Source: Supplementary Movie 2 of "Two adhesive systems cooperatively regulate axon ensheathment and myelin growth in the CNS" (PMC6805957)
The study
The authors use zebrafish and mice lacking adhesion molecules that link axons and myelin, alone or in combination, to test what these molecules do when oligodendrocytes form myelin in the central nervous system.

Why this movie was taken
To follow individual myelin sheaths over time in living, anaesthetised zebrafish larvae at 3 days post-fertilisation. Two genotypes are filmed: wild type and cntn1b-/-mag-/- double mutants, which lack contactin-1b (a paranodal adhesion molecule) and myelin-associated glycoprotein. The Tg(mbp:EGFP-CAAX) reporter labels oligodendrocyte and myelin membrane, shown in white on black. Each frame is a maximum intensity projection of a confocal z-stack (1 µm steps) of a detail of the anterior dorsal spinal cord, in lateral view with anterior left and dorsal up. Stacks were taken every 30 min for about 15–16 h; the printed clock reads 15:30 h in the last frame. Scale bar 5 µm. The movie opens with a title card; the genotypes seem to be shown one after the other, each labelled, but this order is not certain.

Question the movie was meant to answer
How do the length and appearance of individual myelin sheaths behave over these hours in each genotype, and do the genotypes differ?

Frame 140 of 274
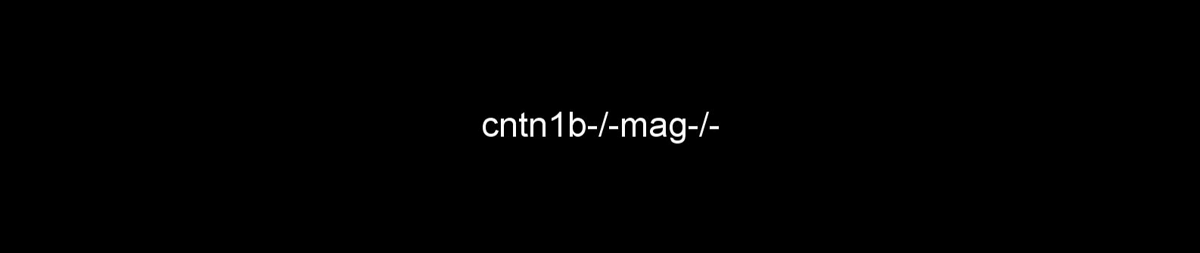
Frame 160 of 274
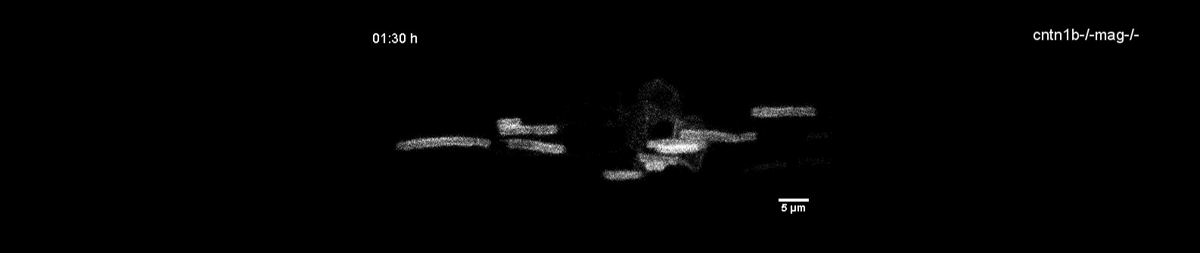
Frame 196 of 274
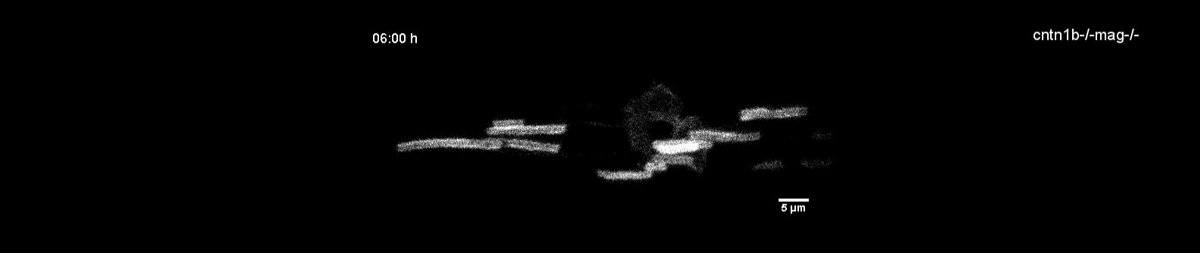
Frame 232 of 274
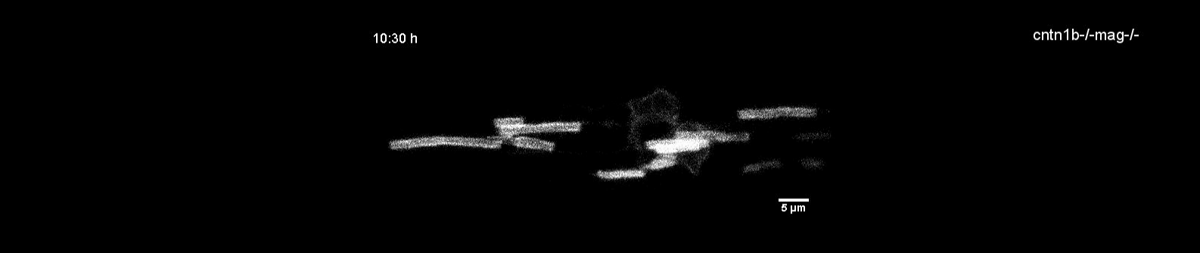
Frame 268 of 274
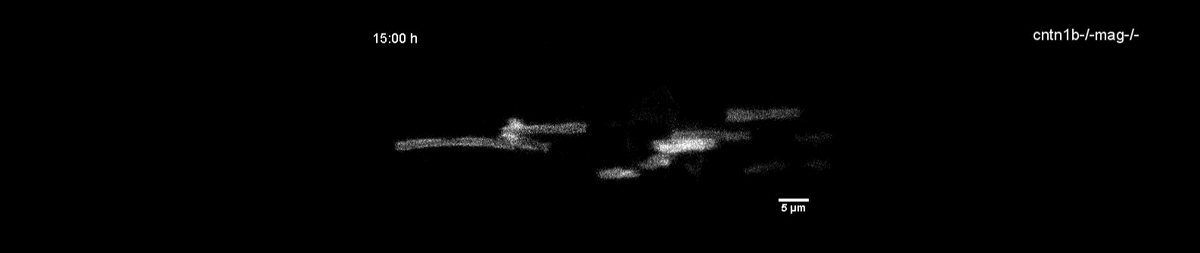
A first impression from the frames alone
Cell body and a curved arm of membrane enclose a rounded, signal-free space about the size of a small cell. The close-ups show a sharply dark, rounded space about 4-6 µm across. It is bounded dorsally by the soma, anteriorly by a thin arm and ventrally by the sheaths. It narrows over the first hours, and later the anterior arm forms a clear arch around it (about 10:30-12:30 h). The space is darker than the soma interior. In a maximum projection a nucleus should still have labelled membrane above and below it, so the space is unlikely to be this cell's own nucleus. The wild-type soma sits directly on its sheaths with no comparable space. It is inference that the membrane may be draped around an unlabelled neuronal soma, which would be a targeting error expected if axon-specific adhesion is weak. A simple gap between diverging processes would look the same.

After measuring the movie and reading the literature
Dark pocket beside a mutant myelin-forming cell
In the single mutant cell filmed, faint membrane rings a black pocket for about 12 hours, but what is inside cannot be told: it may be a plain gap or a loose collar around a neighbouring cell, and wrapping of cell bodies in these mutants is already reported in the paper.

The test that would decide this, a z-stack or a neuronal or nuclear label, cannot be run on a projected movie. What follows concerns one mutant cell.

Oligodendrocytes in young zebrafish sometimes put membrane around neuronal cell bodies instead of axons. The first reader saw a dark rounded space under the presumed cell body of a double mutant and asked whether it might be such a neuron.

The space is real. It is closed at 25 of 25 time points from 0 to 12 h, at three thresholds scaled to cell brightness. Its core is 0-0.8 grey, against 6-15 in the dome, and averaging 13 time points reveals almost no hidden signal, although the display floor is clipped. This argues against the cell's own nucleus. It starts at about 4.8 x 4.5 µm, shrinks from 14 to 4 µm2 by 2.5-3 h, stays near 5-6 µm2 and widens to 11 µm2 by 12 h. Later the arm and dome fade, and the outline cannot be followed.

What lies inside is untested. The blackness that argues against a nucleus argues equally against a fully wrapped neuron: a wrapped body in Supplementary Movie 1 is 3-20 grey inside, and Fig. 1a shows membrane across such faces. The change in area suits membrane edges shifting around a gap. A comparable arm round a black gap appears in wild-type Movie 1, in 6 of 20 sampled frames, so the feature is not shown to be specific to the mutant; that count speaks against the targeting-error reading. My preferred reading is a projected gap (about 55%). Against it stand the 12 h persistence at one place and the starting size, which leave a partial collar around an unlabelled soma at about 35%. That the dome is the oligodendrocyte soma is also inference: Supp. Fig. 2d shows a balloon-like dorsal profile in this genotype.

One mutant cell and one wild-type cell in this movie cannot support a genotype difference, and neither of the two other movies opened has another cntn1b-/-mag-/- cell.

If the space were a wrapped neuron, it would be an example of what the paper reports: cell-body wrapping is the subject of Fig. 1 and was also found in cntn1b-/-mag-/- fish and in most wild-type fish at 3 dpf. The same cell is printed in Fig. 2e, with the dark space visible and unmarked. Figs. 3 and 4 do not address it. The nearest other papers filmed engagement with and retraction from cell bodies (PMC6912162) and counted wrapped bodies (PMC5912901). What is left as new is the shrinking and widening of one void of unknown content. Low interest.

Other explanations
(1) Partial, equatorial collar of membrane round an unlabelled neuronal soma: about 35%. For: long-lived closed outline, starting size, known phenotype in cntn1b-/-mag-/- (Supp. Fig. 2g), ring-like profiles with HuC:mCherry inside in caspr-/-mag-/- (Fig. 1d). Against: minor axis falls to about 1.7 µm, although membrane spreading over part of a soma could hide some of it. (2) Complete wrapping: about 3%. It should give signal over the whole face in a maximum projection and none is detected. (3) The cell's own nucleus: about 4%. It should have labelled membrane above and below, and the void does not follow the dome. (4) Vessel, other glial cell or fluid space: about 3%, untested. Separate doubt: the dome may itself be a wrapped neuron, since Supp. Fig. 2d shows a balloon-like profile dorsal to an elongated soma in this genotype.

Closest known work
PMC6805957 (source, opened): nearest. Same genotype, reporter and cell; reports cell-body wrapping in double mutants; does not mention this profile. PMC6912162 (opened at passages): nfascb mutants mistarget myelin to cell bodies; time-lapse of single oligodendrocytes shows engagement with and retraction from a cell body in wild type; differs in gene and says Caspr disruption did not affect targeting. PMC5912901 (opened at passages): cell-body myelination when myelin supply exceeds axons, low level in controls, profiles followed 4 to 8 dpf; differs in cause. PMC9929266 (abstract only): domoic acid, wrapped neuron bodies. Left as new: only the shrink-and-widen time course of one unlabelled void.

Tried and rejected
Noise: rejected, 25 of 25 time points. Dimming or threshold artefact: three soma-scaled thresholds keep the shrinkage and the 10-12 h widening; opening from 12.5 h on is not reliable. Hidden faint signal: averaging 13 time points found almost none, while the same average clearly shows the dome, limited by display clipping. Rigid pocket moving with the dome: not supported. Wrong scale: checked. Automated hole count as a genotype comparison: dropped, it also picks up inter-sheath gaps, and zoom and clipping differ between movies. Arm-width profile: contaminated by bright sheath. JAM2 search: nothing closer.

